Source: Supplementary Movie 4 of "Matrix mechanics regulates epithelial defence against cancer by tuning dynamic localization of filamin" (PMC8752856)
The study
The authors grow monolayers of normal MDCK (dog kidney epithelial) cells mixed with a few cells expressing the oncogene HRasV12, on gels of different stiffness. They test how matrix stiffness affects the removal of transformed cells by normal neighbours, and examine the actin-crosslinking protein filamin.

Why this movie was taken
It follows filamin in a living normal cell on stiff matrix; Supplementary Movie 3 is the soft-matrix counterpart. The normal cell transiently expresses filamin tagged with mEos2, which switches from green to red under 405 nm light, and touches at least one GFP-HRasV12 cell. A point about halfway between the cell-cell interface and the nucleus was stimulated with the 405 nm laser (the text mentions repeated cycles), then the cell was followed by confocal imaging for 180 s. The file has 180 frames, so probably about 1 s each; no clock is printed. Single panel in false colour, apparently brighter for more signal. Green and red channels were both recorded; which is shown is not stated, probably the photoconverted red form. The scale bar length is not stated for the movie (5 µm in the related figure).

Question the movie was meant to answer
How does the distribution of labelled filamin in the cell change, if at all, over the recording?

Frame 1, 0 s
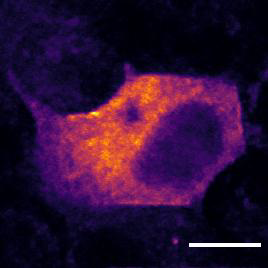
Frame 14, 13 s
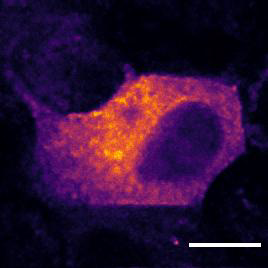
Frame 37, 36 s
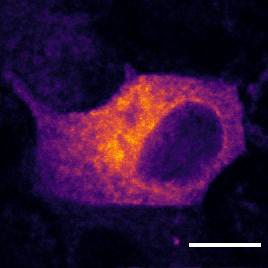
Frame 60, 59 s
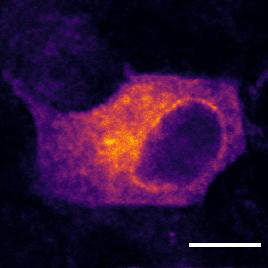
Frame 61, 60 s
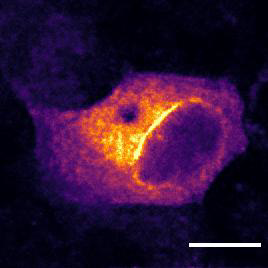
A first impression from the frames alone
Two similar stimulation states, two different outcomes: no nuclear crescent at 0 s, a dense one at 60 s. Frames: a fresh filamin-poor hole sits at nearly the same place at 0 s and at 60 s, so both probably follow a laser cycle. At 0 s the nuclear edge has no band. At 60 s a dense crescent is already there, after a thin rim had built up from about 30 to 59 s. Inference: the first cycle may have primed or exposed perinuclear binding sites that captured the second converted pool, so the movie could be an accidental two-pulse experiment. If so, the nuclear shell is an induced state and not the resting one on stiff matrix. Main rival: a plane change at 60 s and a sloping envelope at 0 s that hid an existing shell.

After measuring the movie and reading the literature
Nuclear filamin band after second flash: priming unproven
In one cell, a bright band of the protein filamin faces the laser spot at the nucleus right after a second labelling flash but not at the start, and fresh local labelling, a shifted focal plane and ordinary protein exchange can account for it without the first flash having prepared the nucleus.

What cannot be tested comes first. This is one cell with two presumed flashes, no image before the first, no stack and no one-flash control. Cause is inferred.

Seen: on stiff gel, labelled filamin starts spread through the cytoplasm with a small dark hole, presumably the laser point. A thin line grows round the nucleus. At 60 s a second hole appears at nearly the same place, together with a dense band on the facing nuclear edge. The facing rim excess is 3-11 units until about 55 s, 17 just before the break and 43 just after it. The two states are not matched: the second hole is deeper (0.26 against 0.47) and refills more slowly.

The reader inferred that the first flash primed the nucleus. Three of four sectors argue against a primed envelope: they already carried a labelled rim before the second flash, hardly changed at it, and then filled no faster. The fourth, facing the laser, did gain more than its surroundings and then filled about four times faster than before. That result goes against me and fits local priming. It also fits simple proximity: the extra gain stops about 60 px from the hole, and more label was made nearby. The focal plane changed too: the nuclear outline stepped inward by 8% in area, its interior brightened and a spot outside the cell vanished. Drift does not explain the rim's growth before the break, when the outline was steady.

In the soft-gel movie steps at 61 and 121 mark flashes, yet the same measurement finds no nuclear rim in its upper sector in 9 of 9 time windows. The stiff cell shows one step and the soft cell two, so the published pair is not matched in pulse number.

The paper plots this step. Fig. 2e shows the 0 s state, the rim and the crescent. A reviewer asked about the sudden rise, and the authors put it down to time lag between frames. A lag alone would not produce a new hole. Fixed cells given no conversion flash show perinuclear filamin on stiff gel, and that pool recovers within tens of seconds after bleaching. A resting shell that exchanges with labelled filamin, then is labelled again nearby, is therefore enough; I put this at about 0.6.

A laser-triggered reset remains possible (0.12): MDCK cells can make a perinuclear actin ring with cortical loss, and here border signal fell 28% as the rim grew. But this rim is slower and persists. Priming stands at about 0.12.

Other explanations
1. Priming by pulse 1 (reader), about 0.12. For: event order; facing edge gains and fills faster after pulse 2 (1 of 4 sectors). Against: other 3 of 4 sectors are not faster (slower by excess, equal by ratio); perinuclear filamin exists in cells without conversion pulses. Confounded by label dose, distance and plane; a local form is not excluded.
2. Laser/calcium-triggered actin reset pulling filamin to the nucleus, about 0.12. For: actin version known in MDCK cells, with laser ablation as a trigger in mammalian cells; border line falls 154 to 111 in the first 60 s as the rim grows. Against: reported reset starts in seconds and reverses in under two minutes, while this rim lags about 15 s and persists to 180 s; the soft cell shows none. Border fade could be drift or spreading label. Untested: no actin or calcium channel.
3. Plane change alone, about 0.1. For: outline step. Against: new hole, whole-cell brightening, distance-limited gain.
4. Time lag between frames (the authors' answer to a reviewer about the kymograph jump), about 0.05 as sole cause. A pause at 60/61 is likely, but a lag alone does not make a new hole.
5. Clipping/display alone, below 0.03: contrast persists at frame 180 with no clipped pixels.

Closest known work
Nearest, opened: PMC8752856 (source). Same cell, pulses and step, read as relocation to the nucleus. Left as new: only the measured details (outline step, distance-limited gain, sector rates), which explain the step rather than add biology.
PMC5140269 (opened, passages): calcium-mediated actin reset, perinuclear actin ring with cortical loss in MDCK and other cells, laser ablation a trigger, repeatable with a 30-60 s refractory period. Differs: actin, fast, reversible.
PMC12868199 (opened, passages): perinuclear actin rims, transient or stable; no filamin passage returned.
PMC11827640 (opened, passages): mechanical or osmotic stress recruits filamin-A through ATR-RASSF1A at the nuclear envelope of HeLa cells. Differs: no laser, no two-pulse test.
PMC5087682 (abstract in search only): refilins bind filamin. Not opened.

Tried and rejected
My first statement that about two thirds of the crescent jump is general brightening is withdrawn: cytoplasm at matched distance but away from the rim gained only 1.16-1.18. My statement that filling is slower after pulse 2 is narrowed to three sectors and to the excess measure; by ratio they are about equal, and the facing edge is faster. Background-texture correlation as proof of plane change: falls to 0.78 at 60/61 but also to 0.77 at both Movie 3 breaks, so not specific. Threshold nuclear area (5036 to 3615 in cycle 1) follows brightness; gradient contour is flat over frames 6-60, with a likely poor fit in 1-5 (5922). Fixed-threshold area leaked. Free-minimum hole tracking jumped; fixed sites used. Half-maximum alignment blurred the rim; peak alignment used. Third pulse at 121: not found here, found in Movie 3 by the same measure.

